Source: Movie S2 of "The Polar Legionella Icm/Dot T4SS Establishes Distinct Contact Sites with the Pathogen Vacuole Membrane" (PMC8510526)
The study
The authors infect amoebae and human cells with L. pneumophila and use cryo-electron tomography and fluorescence microscopy to examine how the bacterium, and its Icm/Dot type IV secretion system (a machine at the cell poles that injects effector proteins into the host), relate to the surrounding vacuole membrane.

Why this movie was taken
It is one of three live recordings comparing wild-type bacteria with secretion system mutants. This one shows the ΔicmT mutant, which lacks an inner membrane component of the system and has a defective secretion system. The host is the amoeba Dictyostelium discoideum Ax3, infected for 2 h (MOI 5) before filming. Bacteria produce mCerulean (blue). The host produces AmtA-GFP (green), an endosomal marker, and P4C-mCherry (shown orange), a probe for the lipid PtdIns(4)P. Single panel, live confocal microscopy, deconvolved. Each recording lasts about 60 s; the printed clock runs from 0 to 58 s. Scale bar 1 µm.

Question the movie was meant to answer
How does a bacterium with a defective secretion system behave inside its vacuole over about a minute, and how do its poles relate to the vacuole membrane?

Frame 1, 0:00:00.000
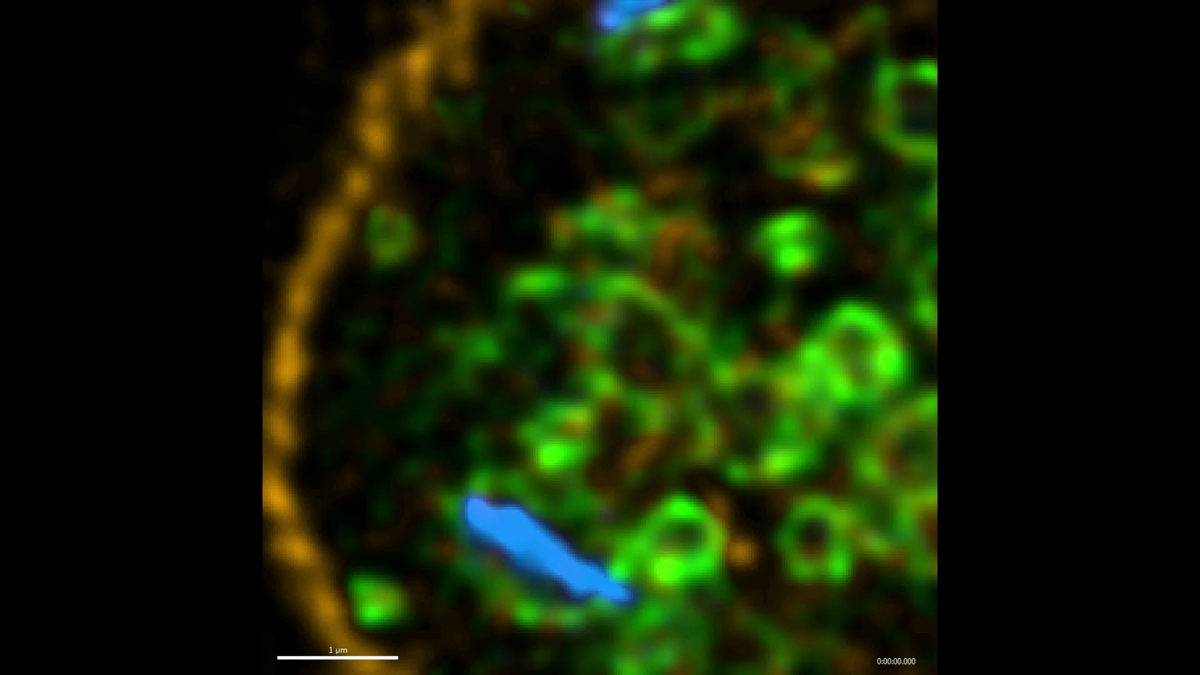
A Dictyostelium amoeba has taken up Legionella by phagocytosis, and each bacterium should sit in a vacuole derived from host membrane. Wild-type bacteria use the polar Icm/Dot system to inject effectors that divert this vacuole from the endocytic route and enrich it in PtdIns(4)P. The ΔicmT mutant cannot do this effectively, so in other work its vacuole keeps endosomal character and proceeds toward lysosomes. The recording asks whether, without working secretion, the bacterium stays fixed or shifts inside its compartment, and whether its poles hold contact with the membrane.

About two hours into infection, one mCerulean-filled rod, roughly 1.5 µm long, lies near the host cell edge, and a second is only partly in view. Patchy AmtA-GFP membrane follows the long flank of the first rod at a distance, leaving a dark gap that suggests a spacious vacuole. One pole lies close to a bright AmtA-positive endosome, but a single optical section cannot show whether they touch. P4C marks PtdIns(4)P strongly at the plasma membrane and weakly on internal membranes, with no clear coat around this bacterium, as expected for a defective secretion system. Many AmtA-positive rings show a well-stocked endosomal system. Movement cannot yet be judged.

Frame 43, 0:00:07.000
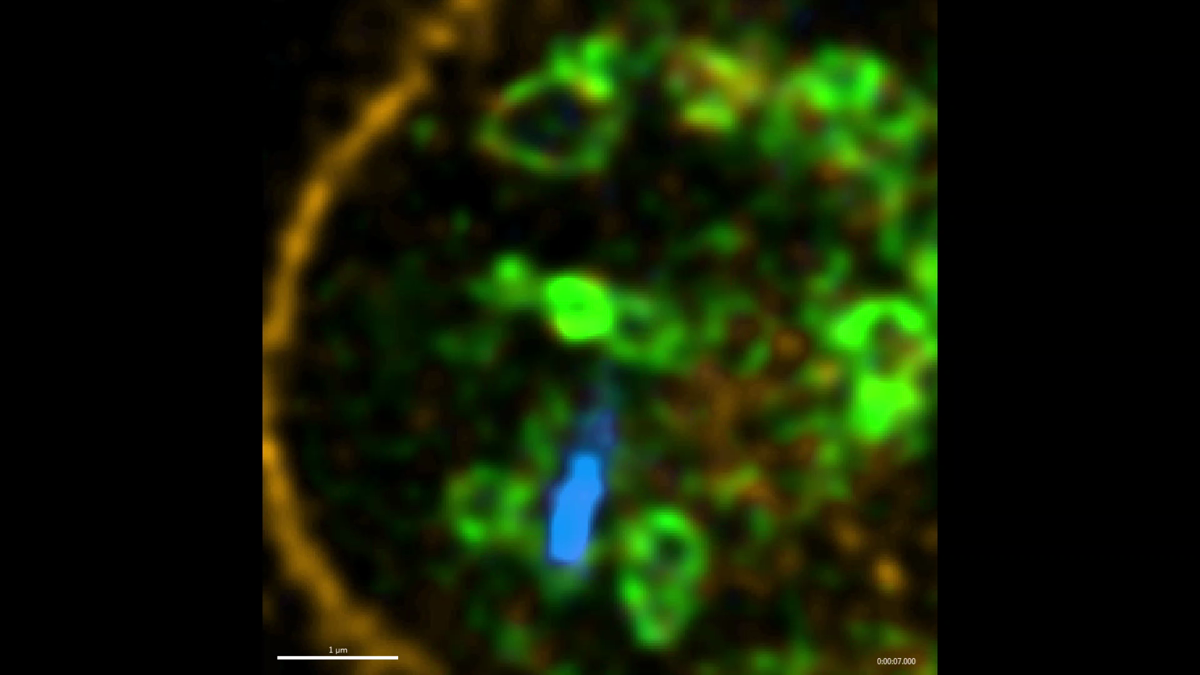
The ΔicmT bacterium turns inside its vacuole: its long axis sweeps through more than 90° in one main direction, first lying nearly parallel to its starting line and ending close to perpendicular. Around 2-3 s only one end stays bright while the rest fades, so the rod probably also tips out of the optical section. AmtA-GFP now outlines a nearly complete, roomy membrane at about 1-4 s, confirming the spacious vacuole. The rod changes angle and sits off-centre within it, and its poles come near different stretches of membrane. That argues against firm polar attachment, although the vacuole also shifts and changes outline, so some turning may be shared.

Thermal motion in a fluid lumen, with jostling by host organelle traffic, could probably drive this. The pole's proximity to the neighbouring endosome did not last. No P4C coat forms, while the plasma membrane stays PtdIns(4)P-rich. By 7 s the vacuole membrane is only patchily in section, so polar contact there is unclear; the second bacterium has left the view.

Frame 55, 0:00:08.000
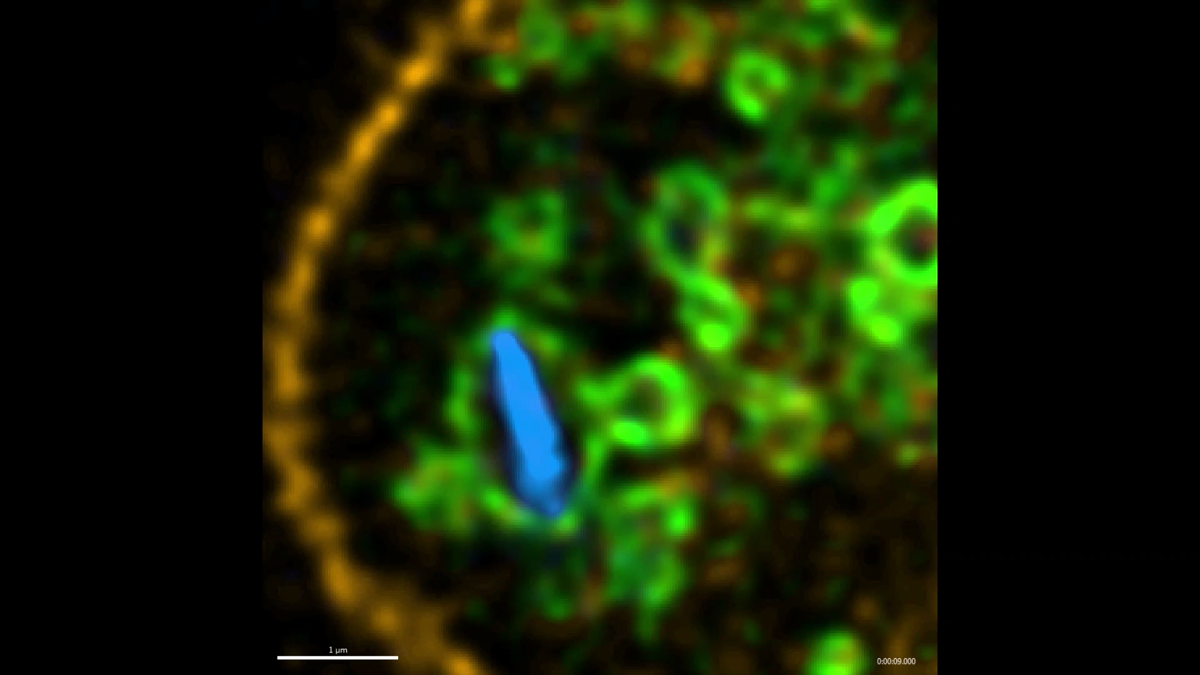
The ΔicmT bacterium keeps reorienting: by the printed 9 s its long axis has swung roughly 30° further, mostly between 8 and 9 s. It also levels out, since the end that was faint at 7 s is now bright and the full rod, about 1.6 µm, lies in section. This supports the earlier reading that it tips in and out of the plane.

AmtA-GFP again traces much of the vacuole, with a clear gap along one flank but membrane close to both poles. That closeness need not mean attachment, because here the compartment is scarcely longer than the rod, so geometry alone would bring the poles near the wall. The continued turning still favours weak or no tethering, probably with Brownian motion and host jostling as drivers.

Neighbouring endosomes rearrange within a second, and an AmtA-positive ring now lies against the vacuole's other flank; docking is possible, but fusion is not shown. The vacuole still lacks a distinct P4C coat, so PtdIns(4)P enrichment remains undetected.

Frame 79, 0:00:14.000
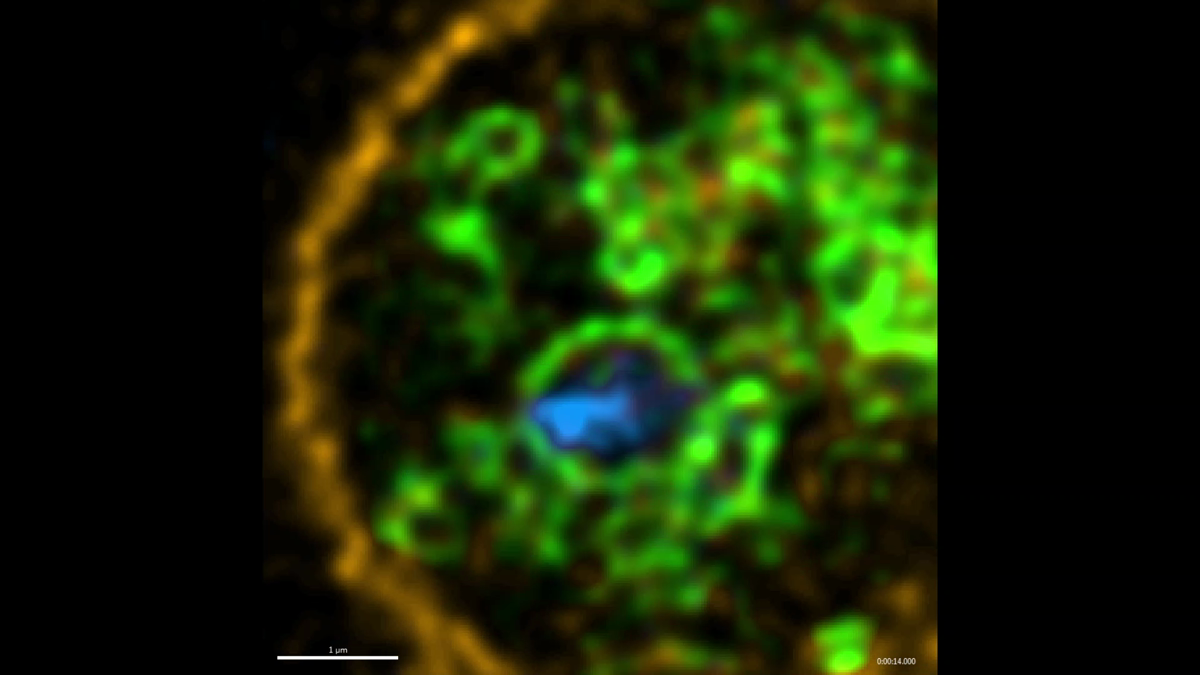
The ΔicmT bacterium keeps turning the same way, swinging about 80-90° between the printed 9 s and 14 s. It turns slowly until 12 s, then about 40° in the next second. By 14 s only one end is bright and the rest of the rod is a faint haze, so it has probably tipped out of section again, although rapid movement during acquisition could also blur it.

The vacuole's long axis, traced by AmtA-GFP, follows the rod from 12 to 13 s, with both poles near its narrow ends. The rod may be stretching a pliable membrane, or bacterium and vacuole may be turning together, so rotation alone is weak evidence against tethering. Once the rod tips at 14 s, the outline becomes rounder. One pole stays near membrane throughout while the other sweeps farther, but lingering contact cannot be told from confinement.

The neighbouring AmtA-positive endosome abuts a pointed bulge of the vacuole at 12 s, then that contact is lost from view; transient docking is possible. No P4C coat appears.

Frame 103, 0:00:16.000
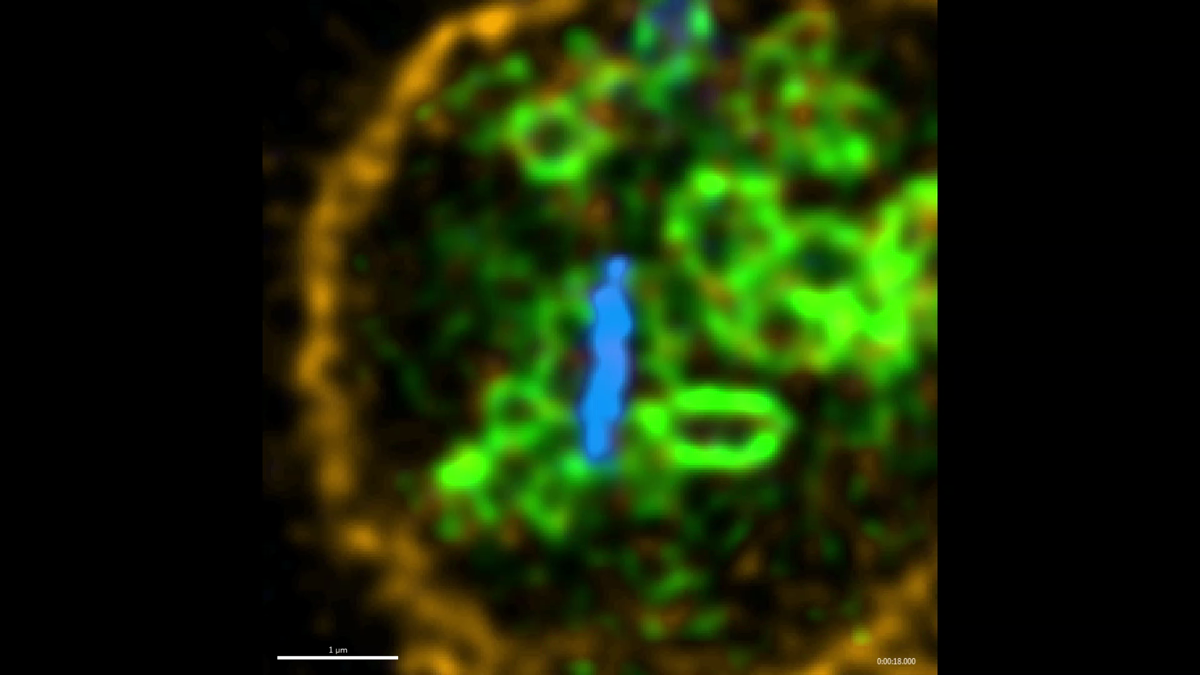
The ΔicmT bacterium makes another large turn, about 70-75° between the printed 14 s and 17 s, starting at roughly 10-15° in the first second and reaching about 30° per second after it, then nearly stops by 18 s. Its mCerulean signal is dim along the whole rod at 17 s and bright at 18 s, when about 1.7 µm lies in section, so the cell probably also shifts in depth or levels out. This supports tipping at 14 s.

Since the start the axis has now turned about 295°, every step in the same direction. Unbiased thermal motion would hardly do that, so a sustained push is likelier: perhaps the host cytoplasm turning vacuole and rod together, or the bacterium itself.

The turn looks like pivoting: one pole drifts about 0.5 µm while the other sweeps a wide arc. A loose contact at the slower pole would allow this, but so would confinement in a pliable vacuole. AmtA-GFP fades to patchy flanking membrane after 14 s, so contact at the sweeping pole cannot be judged.

By 18 s an elongated AmtA-positive compartment lies near the slower pole, without evidence of fusion. P4C still shows no coat. From 16 s, mCerulean is clear among other endosomes, probably from another bacterium, perhaps the one lost earlier.

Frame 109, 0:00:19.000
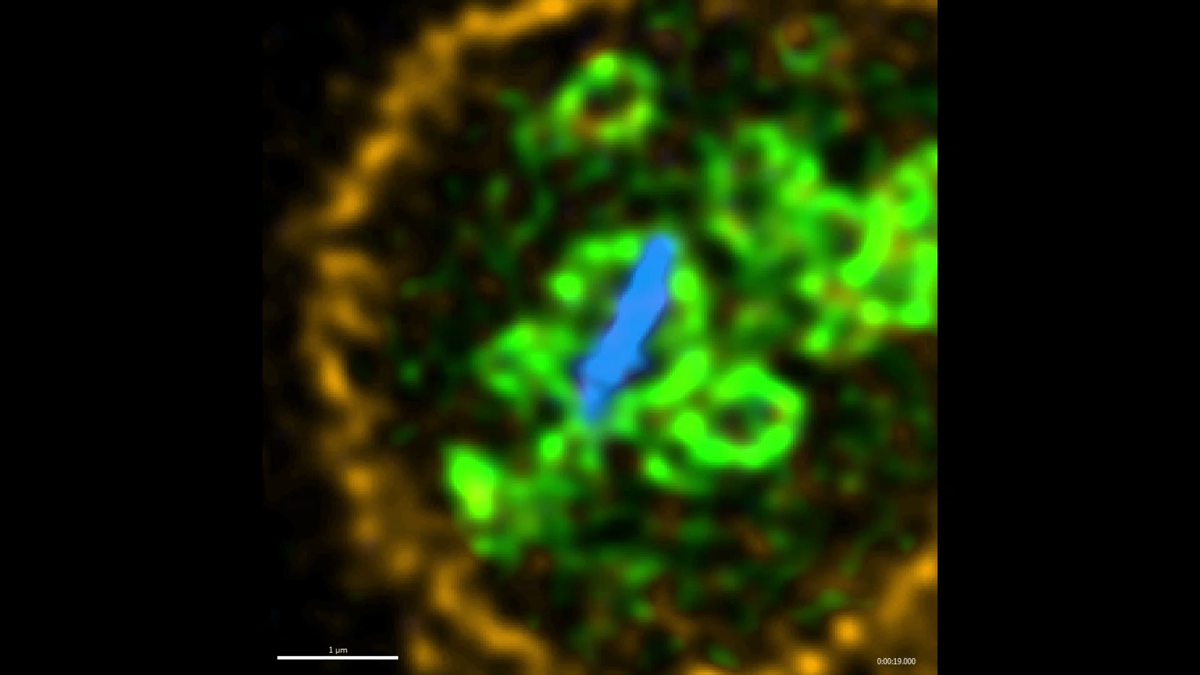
The ΔicmT bacterium reverses: after turning one way since the start, its axis swings back about 20° between the printed 18 s and 19 s, while the whole rod shifts by about 0.3 µm. Whatever drove the long turn has therefore stopped or been outweighed, as expected if the push came from changing host movement or brief contacts rather than a fixed pivot. Both poles now move by similar amounts, about 0.4-0.5 µm, so the slower pole of the last turn is unlikely to be a fixed anchor, though it could be held on membrane that itself moves. Some of this shift may be host cytoplasmic movement, since nearby endosomes also relocate.

AmtA-GFP again outlines much of the vacuole, which is broad around one half of the rod and narrows toward the other pole. The bacterium spans it obliquely, with both ends near membrane and gaps along its flanks, as expected for a rod confined in a space barely longer than itself.

The elongated endosome beside the vacuole now appears rounder and closely apposed, without visible fusion. P4C still forms no coat, and the other mCerulean signal has left the section.

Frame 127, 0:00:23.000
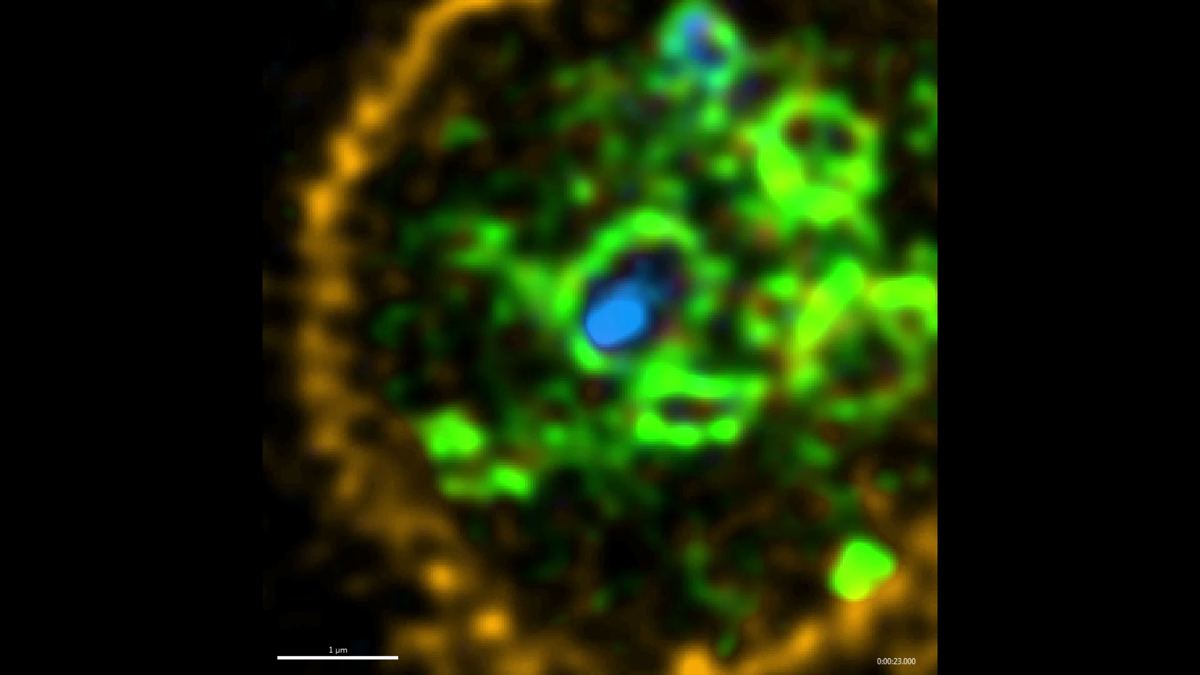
The ΔicmT bacterium now moves mainly by tipping out of the section. Its long axis drifts only about 10° further in the reversed direction between the printed 19 s and 21 s, while one pole dims. By 22 s only a weak patch of mCerulean remains, and at 23 s a compact bright end about 0.5 µm across has a faint haze trailing along roughly the former axis. A depth shift of the host probably contributes at 22 s, since the AmtA-GFP and plasma membrane patterns change too, but the steep tilt at 23 s supports the earlier tipping.

At 23 s AmtA-GFP traces a nearly complete oval vacuole, with the bright end close to its wall and lumen open beyond it. Membrane thus lies near this part of the rod, but the other pole is out of focus, so tethering remains unresolved.

The neighbouring endosome opens into a cup against the vacuole at 21 s, then flattens beside it; docking is possible, fusion unproven. P4C forms no coat. Another mCerulean signal appears inside a small AmtA-positive ring, probably a second bacterium in its own vacuole.

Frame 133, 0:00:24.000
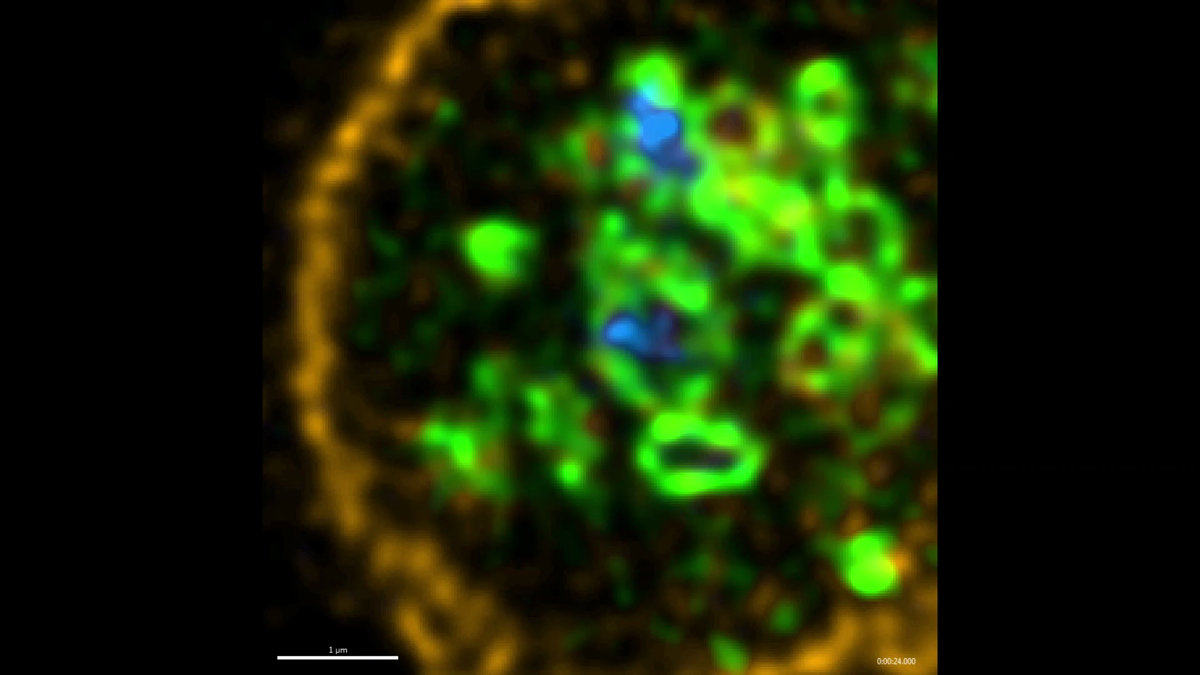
The ΔicmT bacterium stays steeply tilted or sinks further out of section. Its bright mCerulean end shrinks to about 0.3 µm but moves only about 0.1 µm, while the haze from the rest of the rod now trails in a direction turned by roughly 50°. This fits a pivot around the in-focus end, as might occur with a loose contact or simple confinement, but the haze is too faint for a firm angle.

AmtA-GFP breaks into patches, some where open lumen lay at 23 s. The section may now graze the vacuole wall, or another endosome may have moved over it. Many endosomes rearrange too, so host motion or a depth shift probably contributes, and polar contact cannot be judged.

The neighbouring endosome is now a closed ring about 0.4 µm farther away, which favours apposition without fusion. The other mCerulean signal lengthens to about 0.9 µm with AmtA membrane at one end, supporting a second bacterium. P4C still shows no coat.

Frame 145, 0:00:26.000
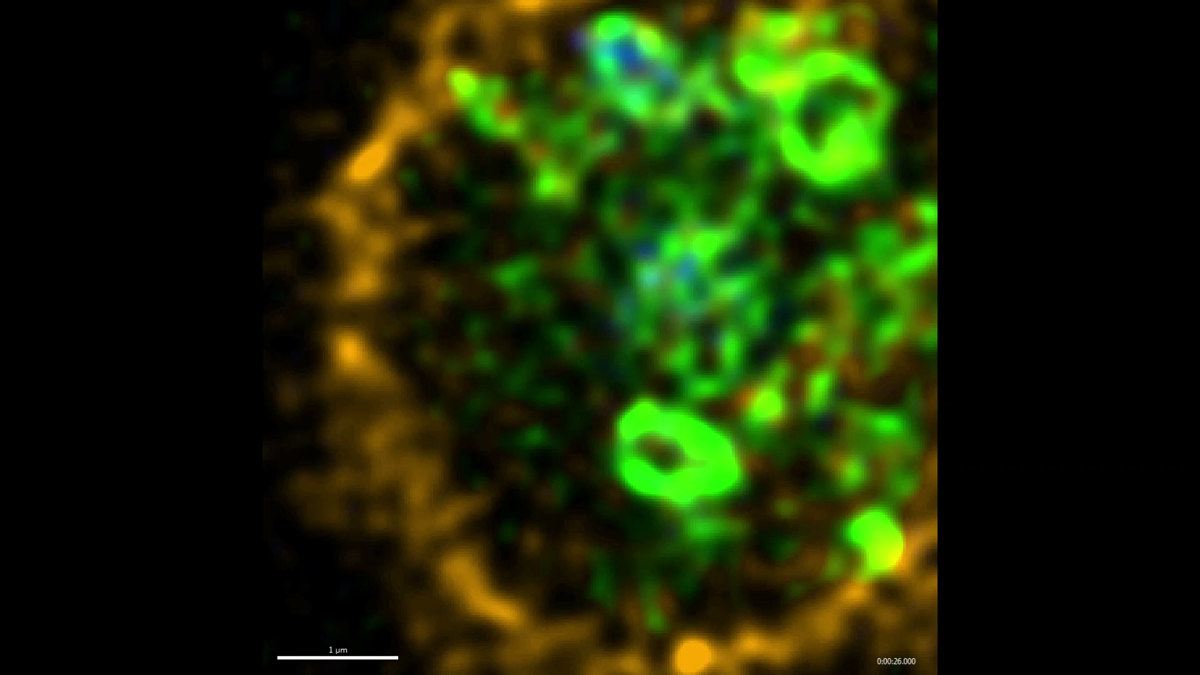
The ΔicmT bacterium drops almost entirely out of the optical section, so its movement inside the vacuole cannot be followed here. By 25 s its mCerulean is a dim streak displaced about 0.4 µm, and by 26 s only faint flecks remain among broken AmtA-GFP patches that no longer form a readable outline. Host movement or a focus change probably contributes strongly: the P4C-labelled plasma membrane turns from a crisp line into a broad, patchy band, as if cut obliquely, and most endosomes are replaced. I would therefore not count this fading as tipping within the vacuole, nor as loss of the bacterium.

The second bacterium lengthens to about 1 µm at 25 s, then dims inside close AmtA membrane at 26 s, supporting a separate vacuole. Both mCerulean signals shift in roughly the same direction, suggesting shared host movement. The neighbouring endosome stays a closed ring, its visible lumen smaller, and ends farther from the remaining mCerulean, again without evidence of fusion. No P4C coat is visible, though with this vacuole out of section that says little.

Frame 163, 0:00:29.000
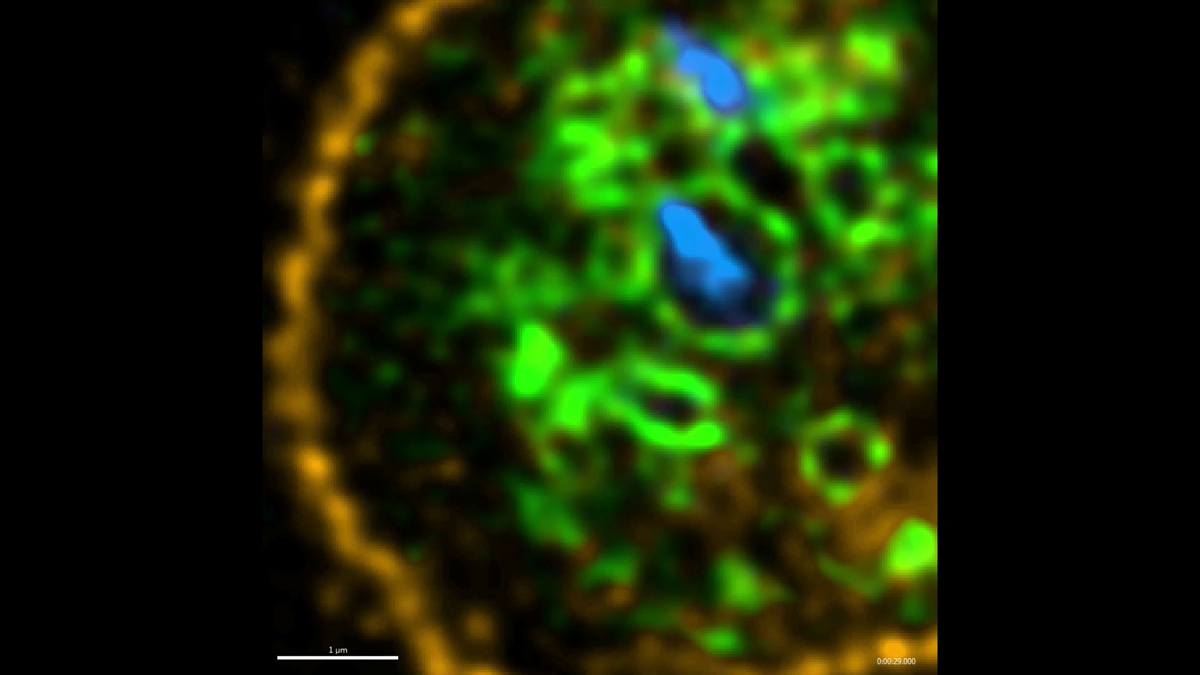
The ΔicmT bacterium is back in section inside an intact, roomy vacuole, supporting the view that its disappearance at 26 s was largely a focus or host depth shift. The second bacterium brightens and the P4C-labelled plasma membrane sharpens at the same time. AmtA-GFP forms a nearly complete oval, about 1.2 by 1.5 µm at 27 s, consistent with retained endosomal character.

The rod is still tilted: mCerulean is bright at one end, with haze reaching toward the opposite wall. This end shortens to about 0.5 µm at 28 s, then extends to roughly 1 µm at 29 s as the axis turns about 20-25°, so the rod probably tips, then partly levels. The bright pole stays near the same end of the vacuole, leaving loose contact possible, but confinement would also hold it there.

A thin-walled endosome lies close to the vacuole at 28 s and flattens by 29 s without visible fusion. With the wall well in section, P4C still shows no continuous coat, only a faint overlap at 28 s.

